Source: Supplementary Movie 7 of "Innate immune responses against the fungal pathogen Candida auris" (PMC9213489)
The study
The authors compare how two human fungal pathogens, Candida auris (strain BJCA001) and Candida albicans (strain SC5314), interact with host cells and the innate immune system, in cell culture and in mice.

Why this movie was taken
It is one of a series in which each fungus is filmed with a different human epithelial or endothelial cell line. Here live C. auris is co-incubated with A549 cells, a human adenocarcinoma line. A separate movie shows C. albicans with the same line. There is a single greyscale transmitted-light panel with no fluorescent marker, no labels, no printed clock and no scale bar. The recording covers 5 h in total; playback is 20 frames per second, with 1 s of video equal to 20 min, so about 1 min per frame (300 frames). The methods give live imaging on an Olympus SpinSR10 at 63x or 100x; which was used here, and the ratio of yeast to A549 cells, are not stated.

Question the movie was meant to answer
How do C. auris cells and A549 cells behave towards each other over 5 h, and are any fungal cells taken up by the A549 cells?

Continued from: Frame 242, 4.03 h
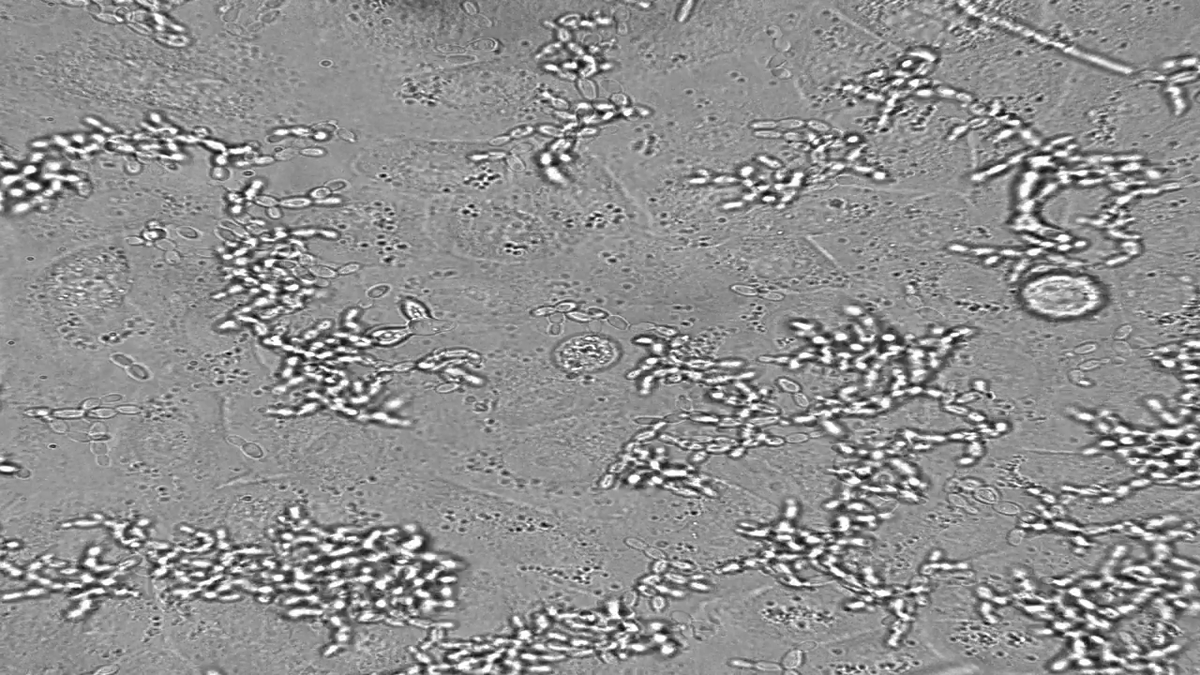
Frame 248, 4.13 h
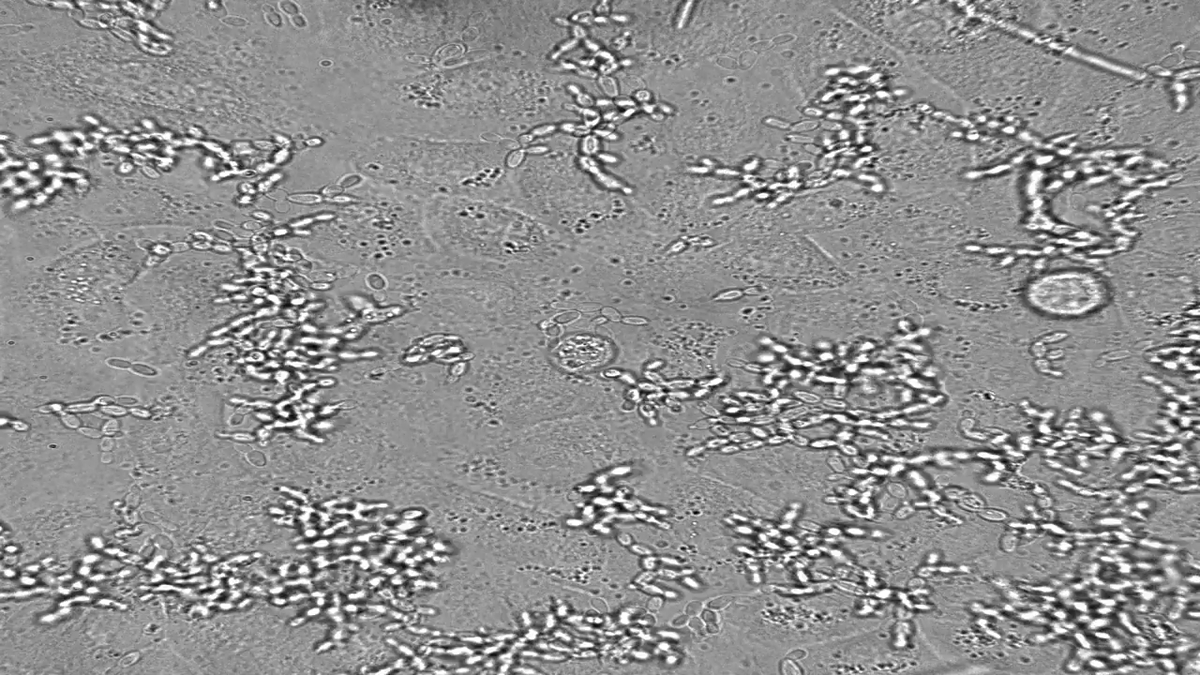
C. auris clusters are again exchanging partners within minutes, so the consolidation of the last note was only partly lasting. Right of the central A549 cell, the joined network pulls apart: its lower-left part separates by about 4.11 h, and the compact mass loses its broad link to the chain below by 4.13 h. That chain stretches toward a branch loosening from the right-hand cluster and meets it by 4.13 h. On the left, by contrast, the two clusters fold further into one mass while a small group stays apart. Budding cannot move whole branches this quickly; fluid motion probably drags on them, with weak links failing and projecting branches catching elsewhere.

The two filaments behave differently, advancing only slowly along straight lines: the upper-right one reaches a yeast cluster by about 4.08 h, and the upper-middle one extends farther into view.

One released fragment reaches the central A549 cell's edge, renewing its end-on contact, and yeasts lie at its upper margin again. Neither this cell nor the right-hand rounded one shows an engulfing cup. The flat epithelium remains without general retraction, so contact still appears to be mainly external and reversible.

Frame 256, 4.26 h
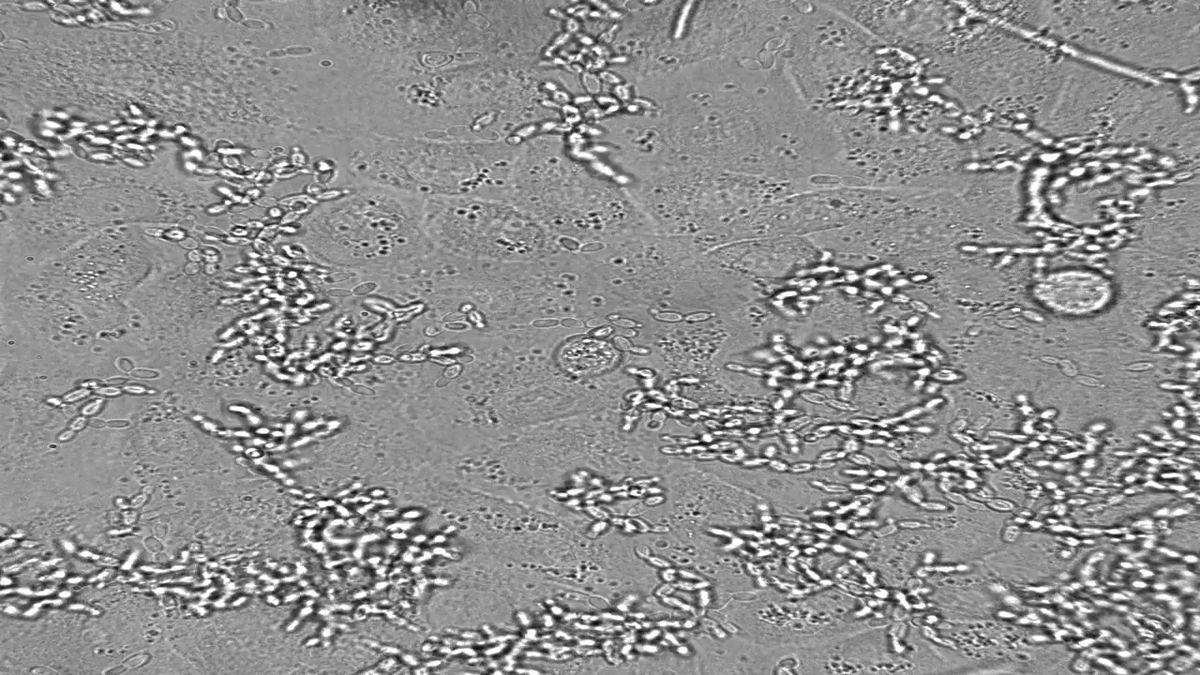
C. auris clusters are still fragmenting and handing pieces to their neighbours, because whole branches break off at once. The upper cluster's side arm folds in from about 4.18 h, tears away after 4.21 h and by 4.25 h lies just above the compact mass right of the central A549 cell. The left mass, folded together in the last note, loses its lower part by 4.25 h, and this trails a chain onto the large mass below by 4.26 h. A slow fold followed by a sudden jump suggests drag on a weak junction until it gives way, with fluid then probably carrying the piece.

The central A549 cell loses its renewed end-on contact as that fragment catches on the network, though yeasts remain at its upper margin. A small yeast group drifts to the right-hand rounded cell's underside by 4.25 h; no cup forms there. The upper-right strand advances less than a yeast length and the upper-middle filament also lengthens, at a similar slow pace, as expected for tip growth. The flat sheet shows no general retraction.

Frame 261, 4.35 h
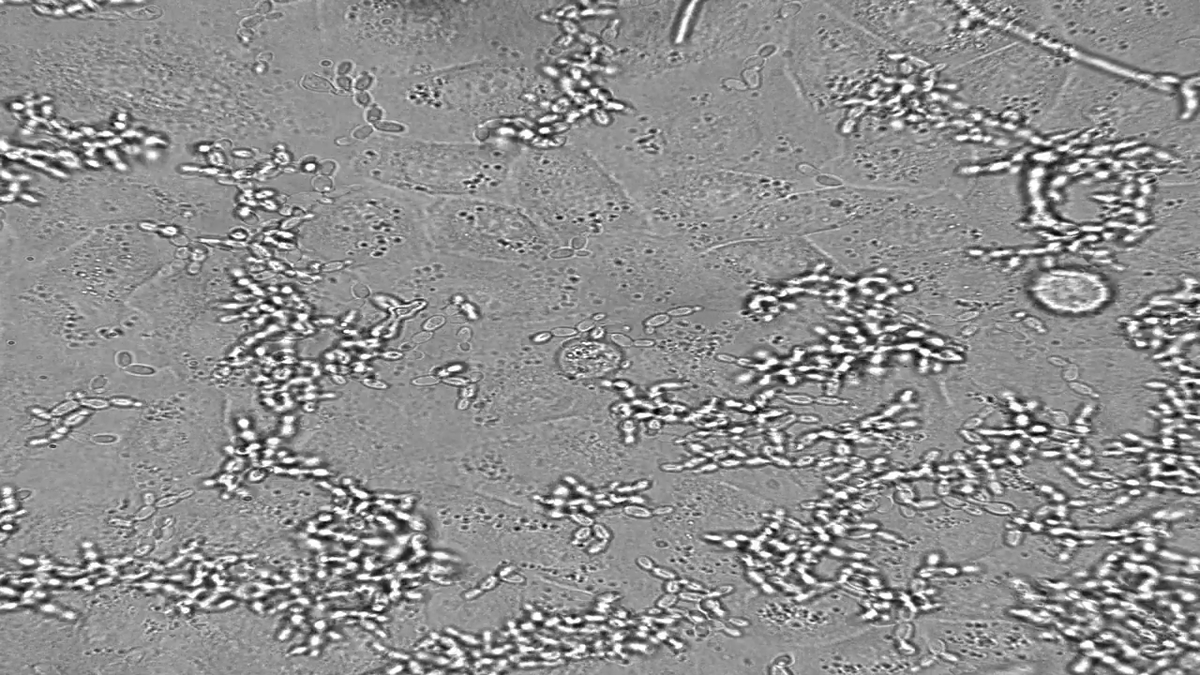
C. auris clusters keep trading partners because the same weak links can break and catch again within minutes. The detached lower piece of the left mass comes up against that mass by about 4.30 h, then pulls away again and hangs from the large mass below by 4.33 h. On the upper left, the long chain snaps between about 4.31 and 4.33 h. The network right of the central A549 cell tightens into one compact mass and loses its link to the chain beneath in the same interval. Several breaks so close together suggest a shared pull, probably fluid motion.

Assembly works at small scale too: faint yeasts drift in over the upper sheet from 4.28 h, and a small group and a pair are lined up as one chain by 4.35 h, faster than budding allows.

The upper-right strand now shows a short stub on its side, behind the tip, from about 4.3 h. A side branch would mean the strand is a living filament, since a sliding fibre would not sprout, but a yeast caught there could look the same at first.

Both rounded A549 cells keep their outlines. Yeasts stay at the central cell's upper margin without a cup, and the flat sheet shows no general retraction.

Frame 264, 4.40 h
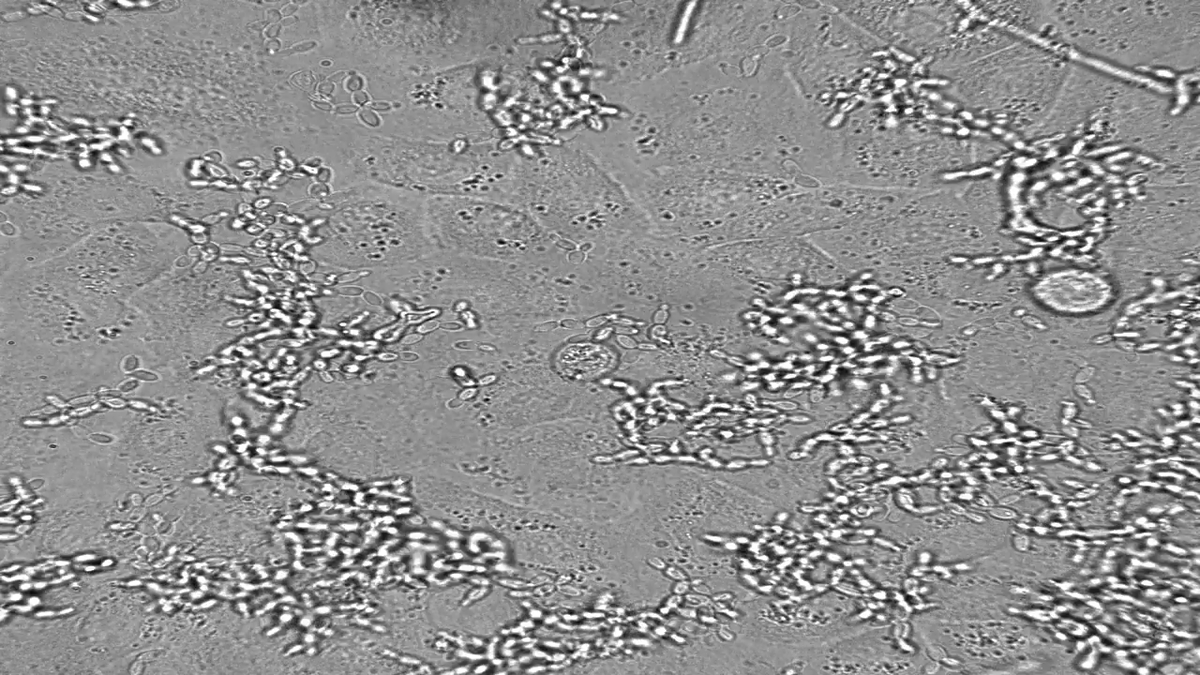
C. auris is still exchanging pieces between aggregates, and one capture is complete within minutes. The free cluster in the lower middle jumps across to the large lower mass by 4.36 h and is folded into its flank by 4.40 h, while that mass separates from its left-hand neighbour by 4.38 h. Such fast gain and loss again points to fluid motion acting on weak links, with branches catching on contact; budding could not enlarge the mass this quickly.

The upper cluster curls its side branches inward, and the chains below and right of the central A549 cell rearrange into an open loop, one end of which lies at the cell's edge. Yeasts at its upper margin swing partly away, as expected for external contact.

The cluster above the right-hand rounded A549 cell draws into a tighter ring, and its lower branches press closer to the cell's upper edge. The cell remains round without a visible engulfing cup, and the flat sheet shows no general retraction.

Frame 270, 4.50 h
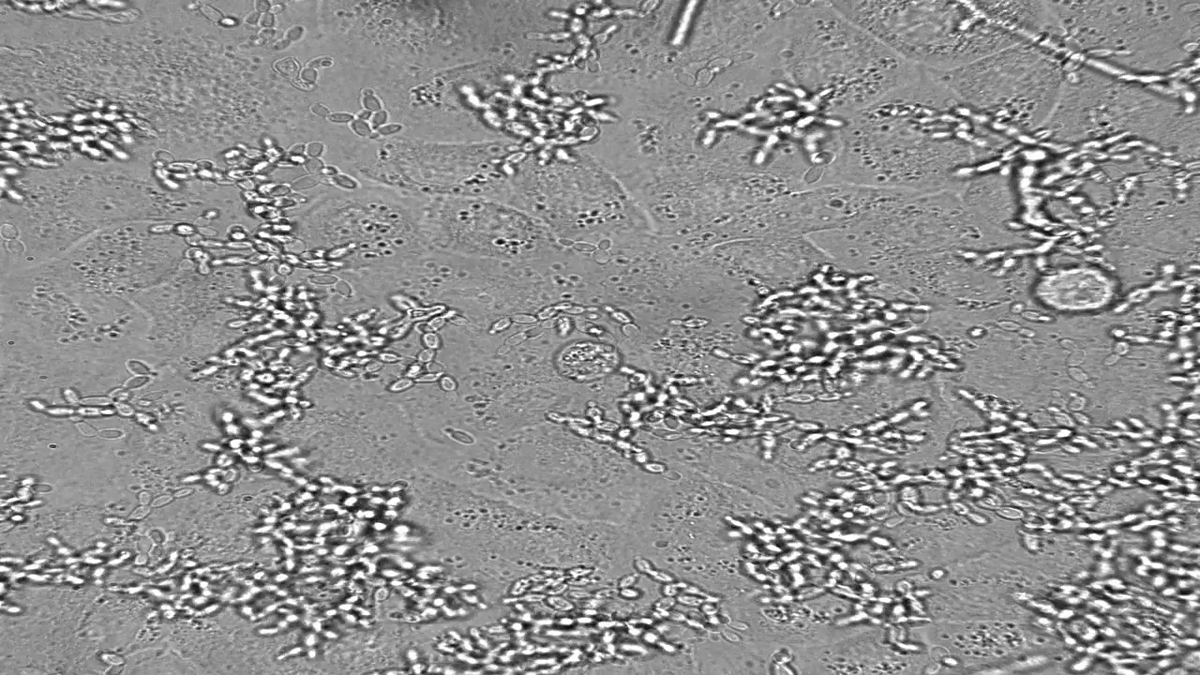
C. auris aggregates are still trading parts, now with one slow stretch that ends in detachment. The cluster at the far end of the chain above the right-hand rounded A549 cell edges away from that chain until about 4.48 h, then lies free by 4.50 h. Steady drag thinning a weak link fits this better than division. The ring nearer the cell loses its open centre, probably by folding or turning edge-on.

Elsewhere, pieces are captured. A side chain bridges two lower-right clusters by about 4.45 h and holds, and the budded group left of the central A549 cell is gone from its place by 4.50 h as a similar chain hangs from the left mass beside the three-lobed body, probably the same yeasts, caught.

The right-hand A549 cell is met on its flank by a branch near 4.45 h that then swings off and back. The loop at the central cell collapses, leaving one end at its edge. Neither cell forms a visible cup, and the flat sheet shows no general retraction.

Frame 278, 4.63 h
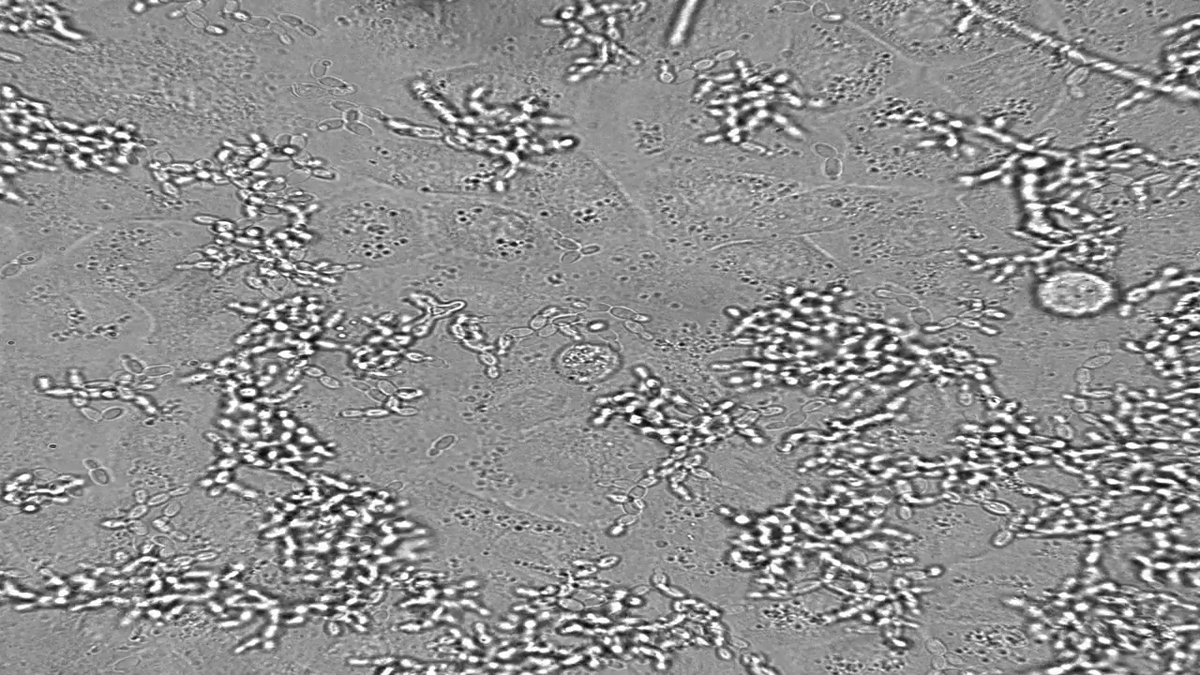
C. auris aggregates are still swapping links, with breaks now outnumbering joins on the left and a new bridge forming on the right. The compact mass right of the central A549 cell sends an arm downward that meets the network below by 4.62 h and remains attached at 4.63 h. Loose yeasts beneath the right-hand rounded A549 cell also shift toward that mass. Such rapid joining points to moving branches catching one another, probably in fluid flow, rather than to new buds.

The upper cluster loses its link to the chain above it, and the left column opens between its upper and lower parts by 4.62 h, while the arm carrying the three-lobed body separates from the column. These failures again suggest weak cell-cell links.

The central A549 cell loses its end-on contact by 4.63 h as that cluster contracts into a freer mass. The right-hand cell keeps branches beside its upper edge and flank, without a visible engulfing cup. The flat epithelium shows no general retraction.

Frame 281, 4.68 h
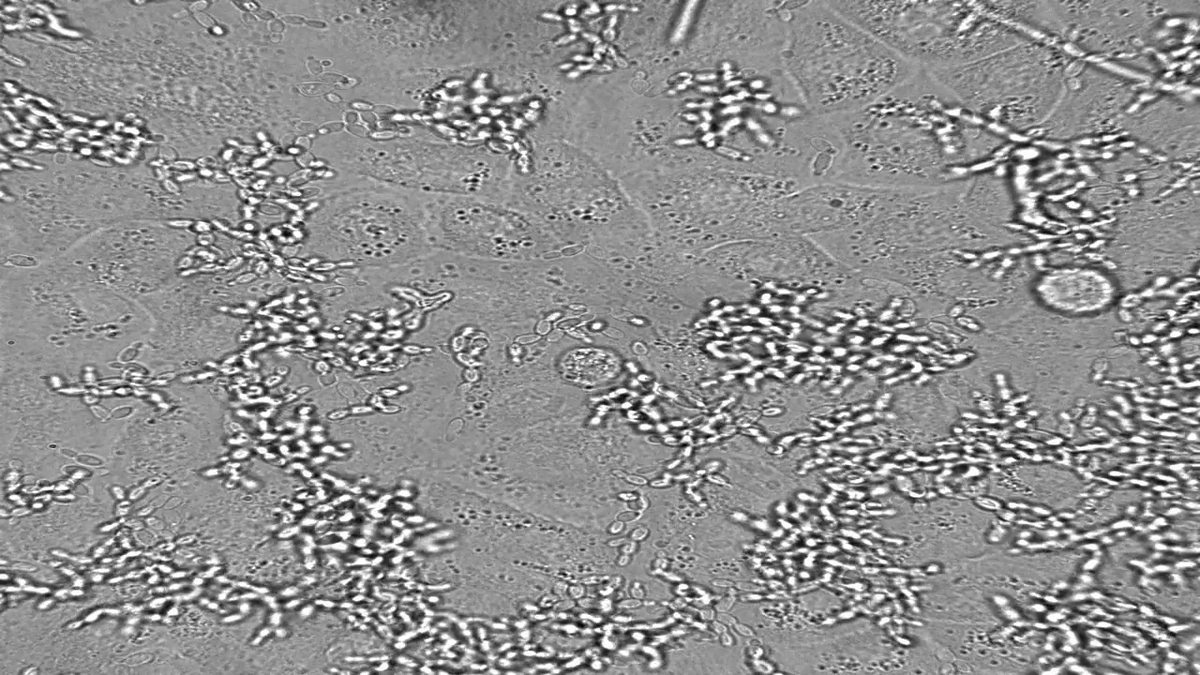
C. auris aggregates are still making and losing links within minutes, and the bridge formed in the last note has already failed. The arm joining the compact mass right of the central A549 cell to the network below parts by 4.65 h. By 4.67 h the mass has drawn in its side of the arm, leaving a short branch projecting from the network. A clean break with recoil or folding on both sides suggests a strained junction giving way, probably under fluid drag; septum cleavage at that point is possible but not shown.

The upper cluster folds its long branches inward and turns, and by 4.68 h it lies against the thin chain on its left. The arm bearing the three-lobed body also closes back toward the left column.

The central A549 cell regains contact, as the cluster that had pulled free swings back against its lower edge by 4.67 h. Neither this cell nor the right-hand rounded one forms a visible engulfing cup. The flat epithelium shows no general retraction.

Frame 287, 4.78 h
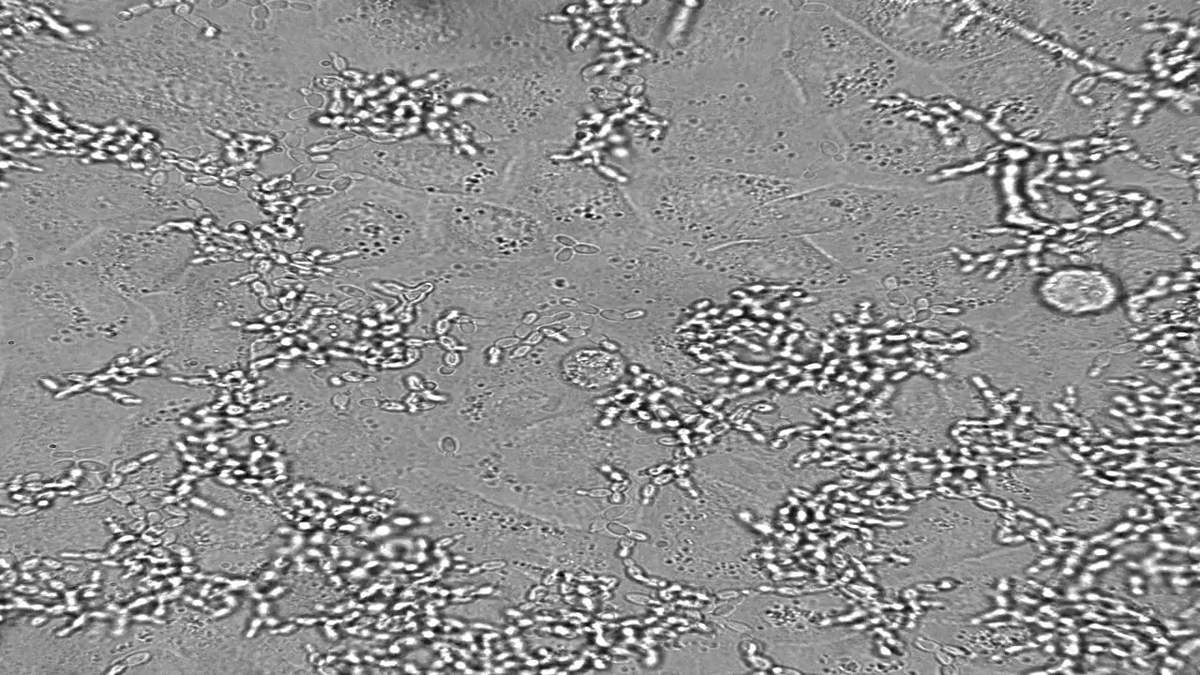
C. auris clusters are loosely held above the epithelium, and this interval shows it well: two upper clusters move steadily in the same direction, toward the left column, while the A549 granules beneath stay in place. Shared motion over a still sheet strengthens the case for fluid drift over growth. The one nearer the middle ends just below another cluster, whose lower chain reaches toward it by 4.78 h.

On the left, joins and breaks again occur together. The side branch loses its broad link to the column by 4.77 h, as a chain from the lower-left network reaches the column's lower end. The column narrows at its junction with the large mass below, while yeasts bridge its upper gap by 4.78 h. The compact mass right of the central A549 cell loosens around an open centre.

The central A549 cell keeps its end-on contact and the right-hand rounded cell its branches, without visible engulfing cups. The sheet shows no general retraction.

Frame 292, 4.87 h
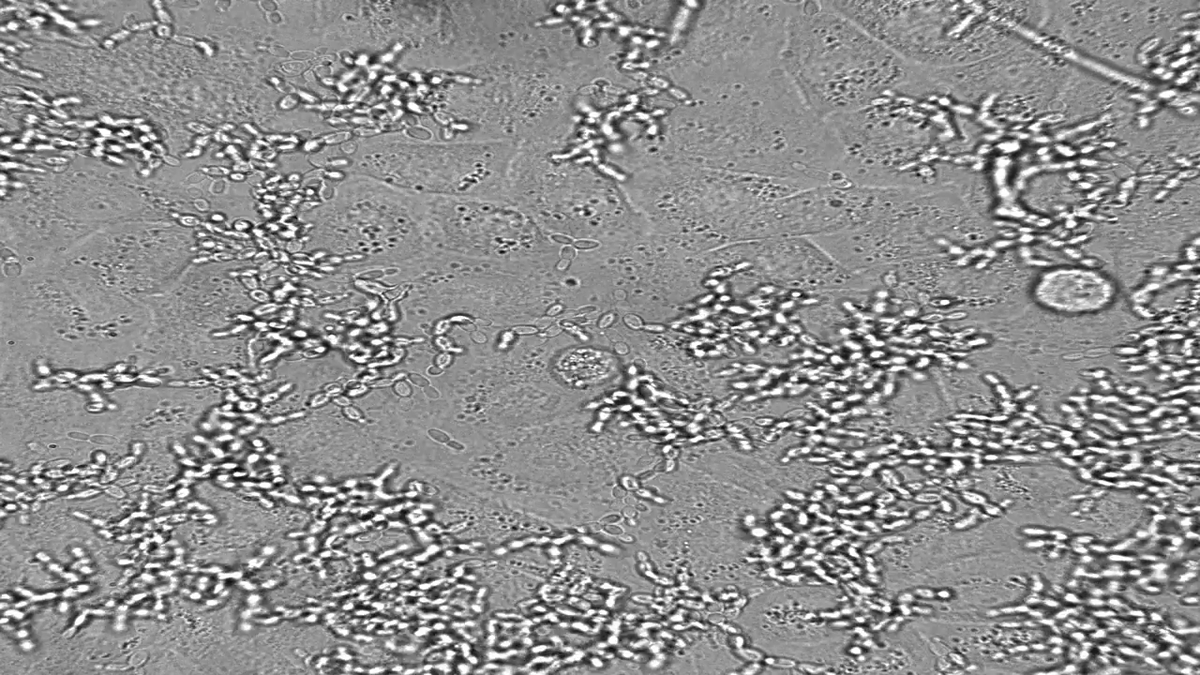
C. auris clusters still exchange links within minutes, and here a narrow chain gives way while the aggregates around it survive. The lower-right bridge is thinned and kinked by 4.82 h, parts by 4.85 h and then retracts on its left side, as expected if fluid drag concentrates on a few weak junctions. The compact mass right of the central A549 cell opens its upper side by 4.87 h, leaving two lobes.

Capture continues alongside this. The small free group beside the left column lines up beneath it by 4.82 h, then bridges two of its parts by 4.87 h. Yeasts above the central cell form a loose line reaching the compact mass, and a long arm suddenly extends from the large lower mass; both changes are too fast for budding.

The central A549 cell stays in contact with the cluster below it, and the right-hand rounded cell remains smooth beside its branches. Neither shows an engulfing cup, and the flat sheet shows no general retraction.

